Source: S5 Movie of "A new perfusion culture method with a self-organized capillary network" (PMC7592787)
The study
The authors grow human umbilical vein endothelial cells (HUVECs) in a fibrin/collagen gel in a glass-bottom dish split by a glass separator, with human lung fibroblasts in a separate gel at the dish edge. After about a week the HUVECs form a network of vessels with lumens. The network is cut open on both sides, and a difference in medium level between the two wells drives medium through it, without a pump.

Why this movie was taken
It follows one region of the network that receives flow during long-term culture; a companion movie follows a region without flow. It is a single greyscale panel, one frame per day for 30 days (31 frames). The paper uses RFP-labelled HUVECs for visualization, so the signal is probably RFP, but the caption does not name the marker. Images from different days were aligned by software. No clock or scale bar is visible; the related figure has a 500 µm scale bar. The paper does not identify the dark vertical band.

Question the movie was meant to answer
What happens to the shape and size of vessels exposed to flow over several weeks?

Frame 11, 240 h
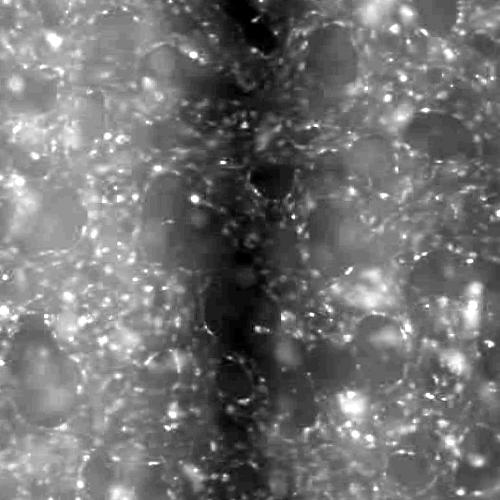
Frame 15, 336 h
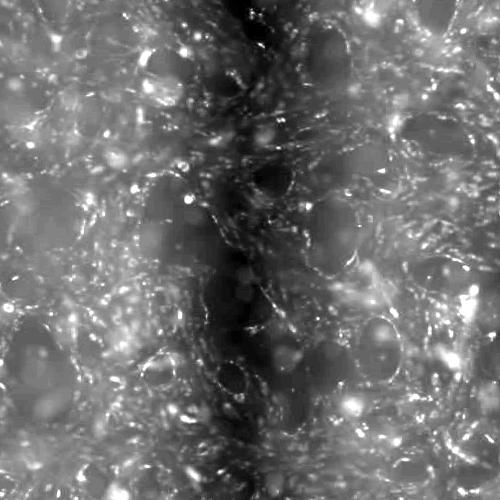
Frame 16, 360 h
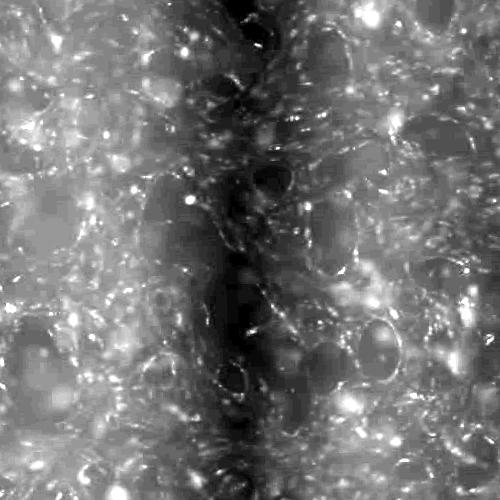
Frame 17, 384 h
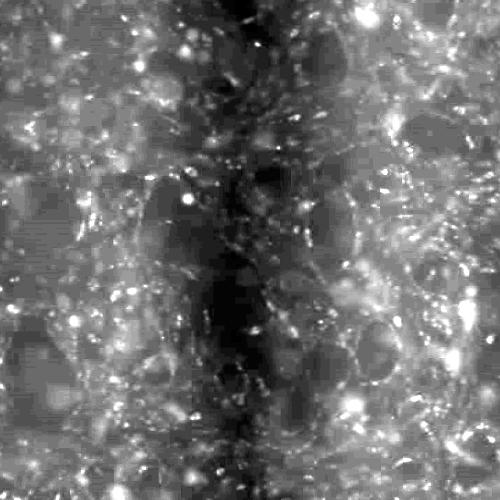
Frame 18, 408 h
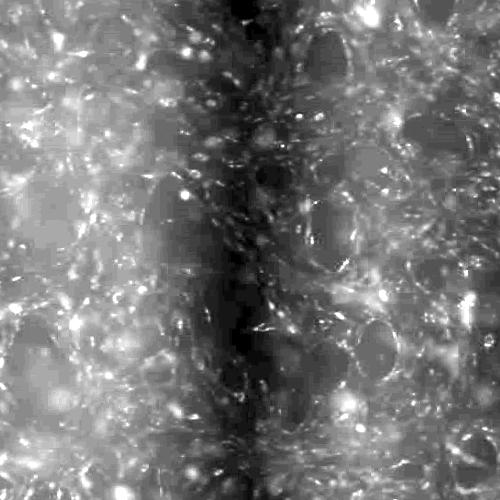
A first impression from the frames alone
Gel pillars are streamlined along the local cell axis, and that axis differs from island to island. Seen: the islands do not shrink as scaled copies of themselves. The lower-right island and the lower island right of the band become narrow ovals elongated roughly parallel to the band. The upper right-hand island becomes a flat, tapered lens roughly perpendicular to it, with streaks continuing past its tips (clear at days 21, 25 and 30). In each case the neighbouring cell files follow the long axis of the nearby wall. Known: in chick membrane, pillars lie along the axis of the dominant vessel. Inference: walls may advance fastest on the flanks of a pillar, as expected if shear or cell traction is locally directional, so pillar shape could serve as a record of flow direction in a network where flow cannot be seen. Uniform digestion or whole-gel contraction would not give different axes in neighbouring islands. Cells following a pre-existing edge would also look parallel, so cause and effect are open.

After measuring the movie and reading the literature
Most gel islands shrink without becoming more elongated
Four traceable gel islands between vessels in a flow-fed culture shrank over three to four weeks, and three showed no trend in proportions while one lengthened slightly; their differing long axes were already there on day 0, so there is no general sign that flow carved them.

In a flow-fed capillary network, the islands of gel between vessels could be carved into streamlined shapes. The first reader saw three islands become ovals with different axes, each flanked by matching cell files. What could not be tested comes first: flow was not mapped in this field, no other movie opened has comparable islands (0 of 2), and only four closed islands could be traced, one of them only to frame 21.

The different axes are real, but they were there on day 0. With one fixed starting contour per island, aspect ratio shows no trend in 3 of 4 islands (lower-right, mid-right, top; p = 0.76, 0.46, 0.63). The fourth, upper-right, rises slightly from 1.74 to 1.85 (p = 0.025, about 0.10 after correction). All four lost area, by about 29-44%.

The proposed mechanism needs flanks to advance faster than tips. Tips moved more in 3 of 4 islands; in the top island flanks moved slightly more. I then shrank the real early frames by computer in three ways and traced them identically. The lower-right and mid-right islands fit scaled copies best, and flanks moving three times as far as tips is excluded for them. For the upper-right and top islands the test cannot decide. The lower island right of the band is an open lobe: it does slim, but its flanks and tip move by similar amounts, read by eye.

Cells touching a rim follow it. In the ring 8-18 px away, none of four islands is aligned beyond random placement. At 18-32 px only the upper-right island is, and only late. Files near the mid-right and lower-right islands run obliquely, so 'in each case' does not hold.

The dark band is very probably the glass separator, with inlet and outlet on either side. Bulk flow should then cross it, yet two ovals lie along it. This is inference.

The paper reports gradual vessel dilation (Fig 3a') and cells parallel to fast flow (Fig 2), not island shape. Pillars aligned with dominant vessels and islands lost by coalescence are published for chick membrane.

The upper-right island remains a weak lead: rotation, slight lengthening and late alignment, but one island with two overlapping rims. I give it 12%. Inherited shapes without a general gain in elongation is about 70% likely for this field; the cause of shrinkage is untested.

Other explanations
1. Equal inward wall motion, which raises AR by geometry alone. It fits the open lobe and cannot be excluded for upper-right or top; lower-right is about 2 SD below it, mid-right about 2 SD below it. Likelihood 15%.
2. Flow- or traction-directed streamlining. Against: strong flank bias excluded in 2 of 4; no AR trend in 3 of 4; no island aligned with cells at 8-18 px. For: upper-right alone (AR slope p=0.025, late outer-ring alignment, rotation). As a general rule 5%; for upper-right alone about 12%.
3. Overlapping depths or focus: upper-right shows a double lower rim in frames 26-31, which could produce its late rotation and AR rise. It does not explain steady area loss in 4 of 4. Main cause of the apparent axes: 5%.
4. Whole-gel contraction: unlikely, since the field keeps registration, but a uniform scale change could be hidden by SIFT alignment. 5%.

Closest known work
Nearest: PMC2911408 (passages opened), chick membrane: pillar axis within 5.6±7.0° of the dominant vessel, in low-shear zones. Same: oval tissue islands inside vessels. Differs: flow measured, small pillars; here flow is unmeasured and axes pre-exist.
PMC8669669 (opened), coalescent angiogenesis: tissue islands shrink and vanish as vessels widen. Same: shrinking islands in a perfused mesh. Differs: in vivo, about 30 h.
PMC11767722 (passages opened): perfused HUVEC fibrin-collagen networks for over 30 days; lumen area and anisotropy rise. No island-shape measure in passages read.
PMC7478591 (passages): flow-driven migration model in quail yolk sac, 4 h.
PMC10706262 (passages): zebrafish meshes mostly grow, reshape and merge.
Left as new: only a small descriptive point, that island proportions stay near constant in 3 of 4 islands here.

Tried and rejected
An unconstrained radial tracer jumped to neighbouring rims and gave a false upper-right rise from 1.02 to 1.8; replaced after viewing overlays. My first summary left out the top island, whose flanks moved slightly more than its tips, and frames 29-31, which raise the upper-right trend; both are now included. The squeeze control of a check under-recovers AR change; a check simulates the actual shrinkage modes instead. Left-hand islands and the small central dark island could not be traced reliably. Tile-averaged cell coherence rises slightly (0.16 to about 0.20), but sharpness varies, so nothing is claimed from it.

